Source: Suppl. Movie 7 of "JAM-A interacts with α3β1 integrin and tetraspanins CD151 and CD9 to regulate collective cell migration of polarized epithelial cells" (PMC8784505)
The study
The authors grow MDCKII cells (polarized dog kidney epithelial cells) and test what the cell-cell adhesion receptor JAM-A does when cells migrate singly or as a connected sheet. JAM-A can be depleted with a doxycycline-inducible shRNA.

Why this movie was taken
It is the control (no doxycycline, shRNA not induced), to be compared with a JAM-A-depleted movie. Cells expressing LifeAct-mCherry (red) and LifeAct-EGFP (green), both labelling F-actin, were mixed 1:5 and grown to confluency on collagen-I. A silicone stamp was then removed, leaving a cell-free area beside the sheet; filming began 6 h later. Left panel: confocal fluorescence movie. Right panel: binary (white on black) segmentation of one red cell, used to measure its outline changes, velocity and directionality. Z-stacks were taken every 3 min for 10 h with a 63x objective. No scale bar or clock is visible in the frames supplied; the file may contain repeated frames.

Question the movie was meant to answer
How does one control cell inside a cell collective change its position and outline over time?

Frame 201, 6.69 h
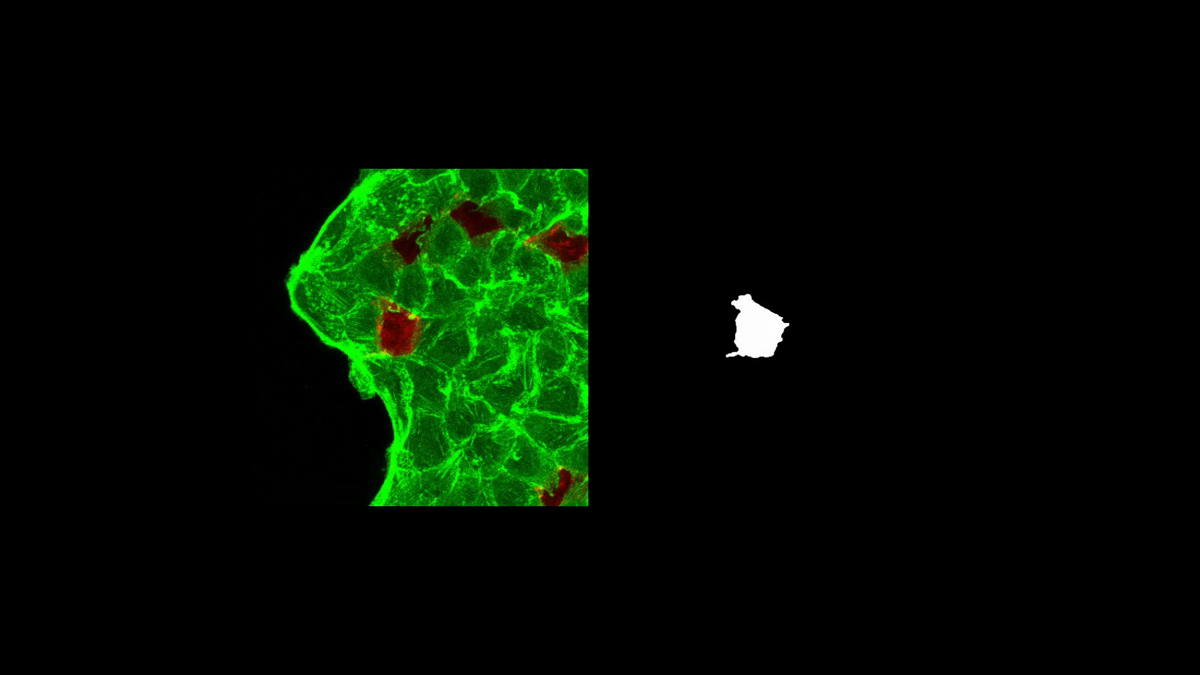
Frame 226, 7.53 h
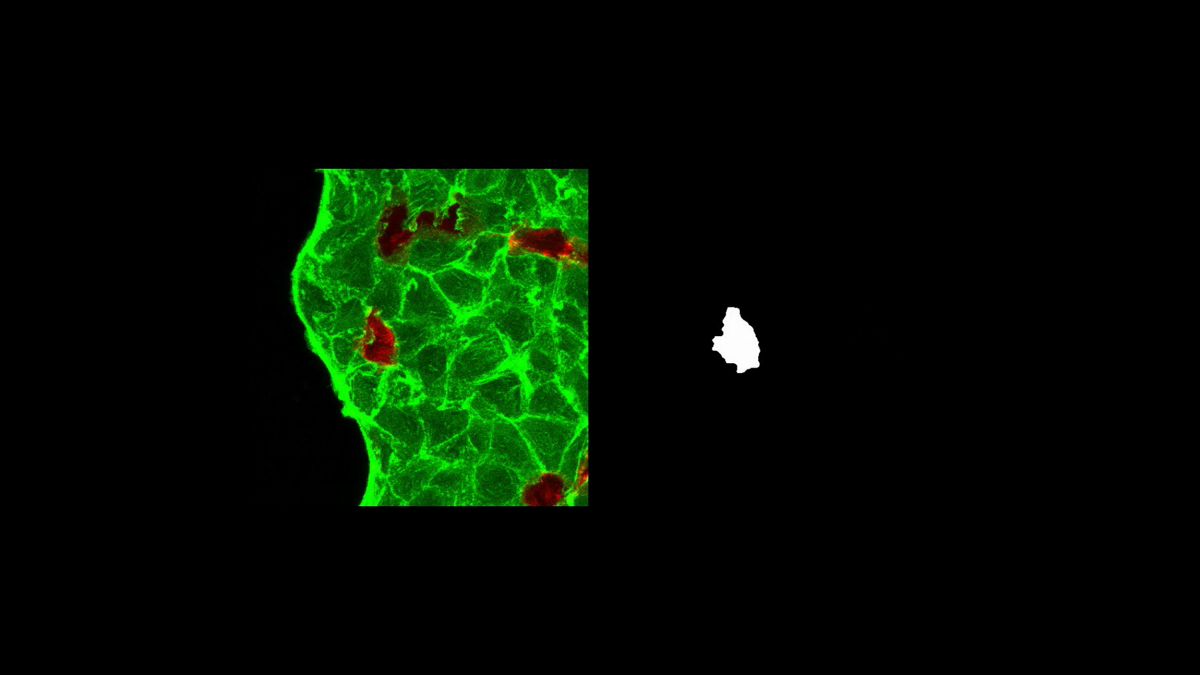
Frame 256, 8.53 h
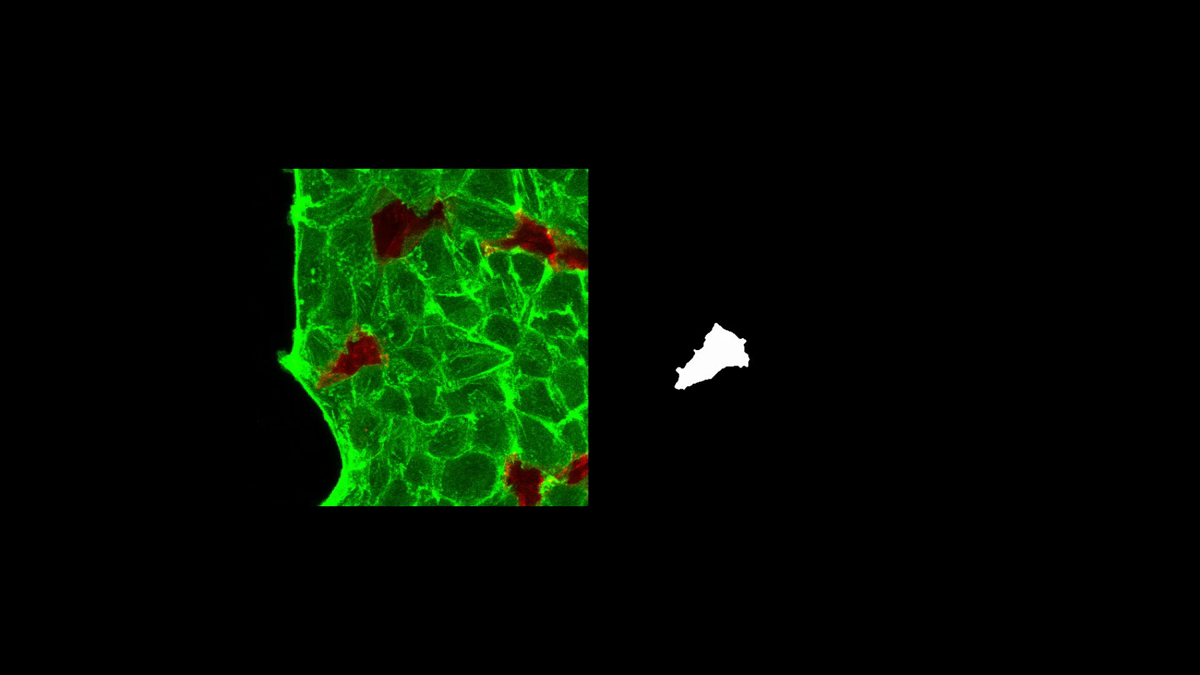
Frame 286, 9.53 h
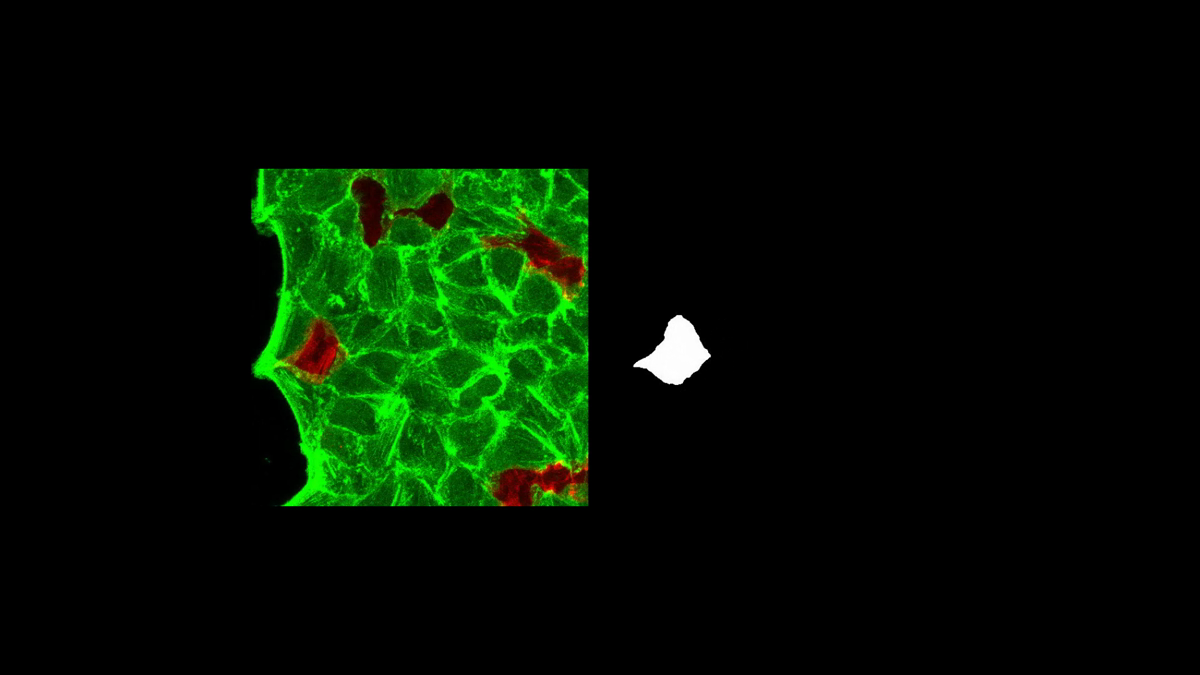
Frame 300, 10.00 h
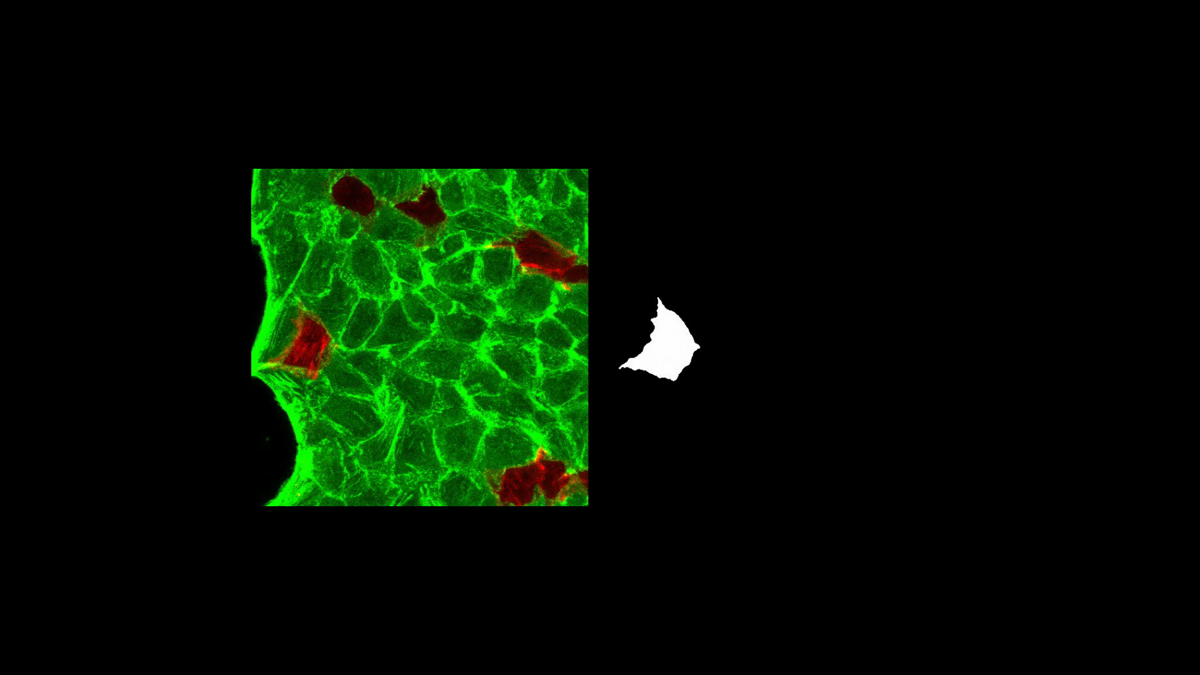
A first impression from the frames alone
The next leading corner forms at nearly the same level along the margin as the follower's former cable contact. Seen: at 6.7-7.1 h a thin straight mCherry-positive process runs along an EGFP cell border to the cable. It leaves the outline by about 7.3 h. Ruffles then begin somewhat farther along the margin, away from the old leader, and the actin-rich corner settles by 8.0-8.3 h close to the old contact's level. The tracked cell sends its broad process there and is in contact with the corner by about 9.2 h. Established: follower pulling has been reported to help decide where a leader emerges in MDCK sheets (PMC6110746, cited in my notes). Inference: a follower's junctional contact may mark or prime a margin site before it protrudes. One instance could be chance, because the tracked cell was chosen for being near the margin.

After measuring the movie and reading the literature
New sheet corner forms at a once-touched junction
In one sheet of migrating kidney cells, a new protruding corner formed at the same cell-cell border that a follower cell's thin process had touched about an hour earlier, but this is a single event, and over the cell's seven hours at or near the edge its contact position predicted corners one hour later no better than random positions.

This rests on one event in one movie, and the tests that would show cause (many margins, force imaging, removing the follower) cannot be run here.

When an epithelial sheet moves into free space, a few points on its edge become leading corners joined by contractile actin cables. The first reader saw a new corner arise near where a labelled follower had touched the cable, and suggested that the touch marked the place.

The coincidence is real. A thin red process runs along the border between two green edge cells, A and B, and meets the cable at 6.6-7.1 h. It is gone by 7.39 h. The corner tip lies at y 359-375 from 8.2 to 9.3 h, against y 368-369 for the last contact. Followed through every unique frame, the A/B border ends at the corner's base, so it is the same junction. The tracked cell reaches it again by about 9.1 h.

Two parts of the story change. Ruffling began at about 6.6 h beside the process while it was still in contact, swept away along cell B, restarted about a cell's width off at 7.5 h and travelled back. And the contact was not special: the cell's red signal was close to the edge in 136 of 144 frames before 7.2 h. After 1.4 h the contact was at a convex corner in 2 of 108 frames, where random edge points score 17-26%. One hour later, a corner lay at the contact's level in 43 of 136 frames, equal to random (0.31). Some results go the other way: 55 and 59 of 136 at half-hour and two-hour lags exceed random, and the late contact alone scores 5 of 7 at one hour, though those frames are one event.

The plainest account, which is inference, is that processes and corners both use cell borders, and that the notch opened and let cell B protrude until its ruffle settled at the border with A. Concave edges carrying cables and convex edges crawling is established in MDCK cells. It does not explain why the ruffle settled at that end of B.

The nearest known work shows followers pulling on future leaders, with forces (PMC6110746). What is left as new is one followed example. The source paper's Figs 2, 3 and 6 and its movie legends say nothing on where leaders form. None of five other movies offers a usable repeat. Priming is not supported, and not excluded.

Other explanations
1. Follower contact primes or marks the site (about 8%). For: same junction in 1 of 1 late event, 5 of 7 late frames matched at 1 h, first ruffle beside the contact, process later returns. Against: 2 of 108 contact frames after 1.4 h were at a corner (random about 0.17-0.26); 43 of 136 at 1 h lag, equal to random; the second bout began a cell away; the process was off the cable from about 7.4 to 8.5 h.
2. Follower traction helps elect the leader without being tied to this contact, as in PMC6110746 (about 15%). For: same cell line, comparable later leaders. Untested: no forces; most neighbours are unlabelled.
3. The tracked cell, marginal at frame 1, follows the corner and regains its place (compatible with the best explanation, so not added to the sum; about 55%). For: re-extension only after the corner exists. Against: no clear free edge regained by 10 h.
4. Artefact (under 3%). Against: process far brighter than bleed-through in red alone; border followed frame by frame.
The remaining roughly 10% is unresolved.

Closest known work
Nearest: PMC6110746 (opened). MDCK II sheets; cells behind future leaders show raised traction and stress before leaders appear, also before second leaders; pulled marginal cells protrude transiently. Same: cell line, follower events preceding a later leader. Different: force zones 2-6 cells deep with statistics, not one follower's process. Left as new: only a single followed example of a labelled process, a junction and a later corner.
PMC12527913 and PMC10482382 (opened): MDCK edges use cables where concave, lamellipodia or adhesions where convex; no follower contacts.
PMC8784505 (source, opened): cryptic lamellipodia in the same mosaics, no leader placement.
PMC10173786 (abstract opening only): lamellipodia-like protrusions at MDCK junctions; not about leaders.

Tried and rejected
A margin-deviation kymograph was distorted by the hooked finger, so arc-length curvature was used; it finds the known corner at 8.1-9.2 h. Red at y about 295 after 9.2 h in a check is not the tracked cell (its tip is at y 361-368) and was ignored. Optical flow lags the edge in x, so junction identity rests on viewing. Tip-tracker values at 7.42 h (y 350) and 8.83 h (y 439) are other bumps. After about 9.4 h the tip touches the panel edge. The lag test compares vertical levels against uniform levels 200-480 in the laboratory frame, not moving junctions, and frames are correlated.

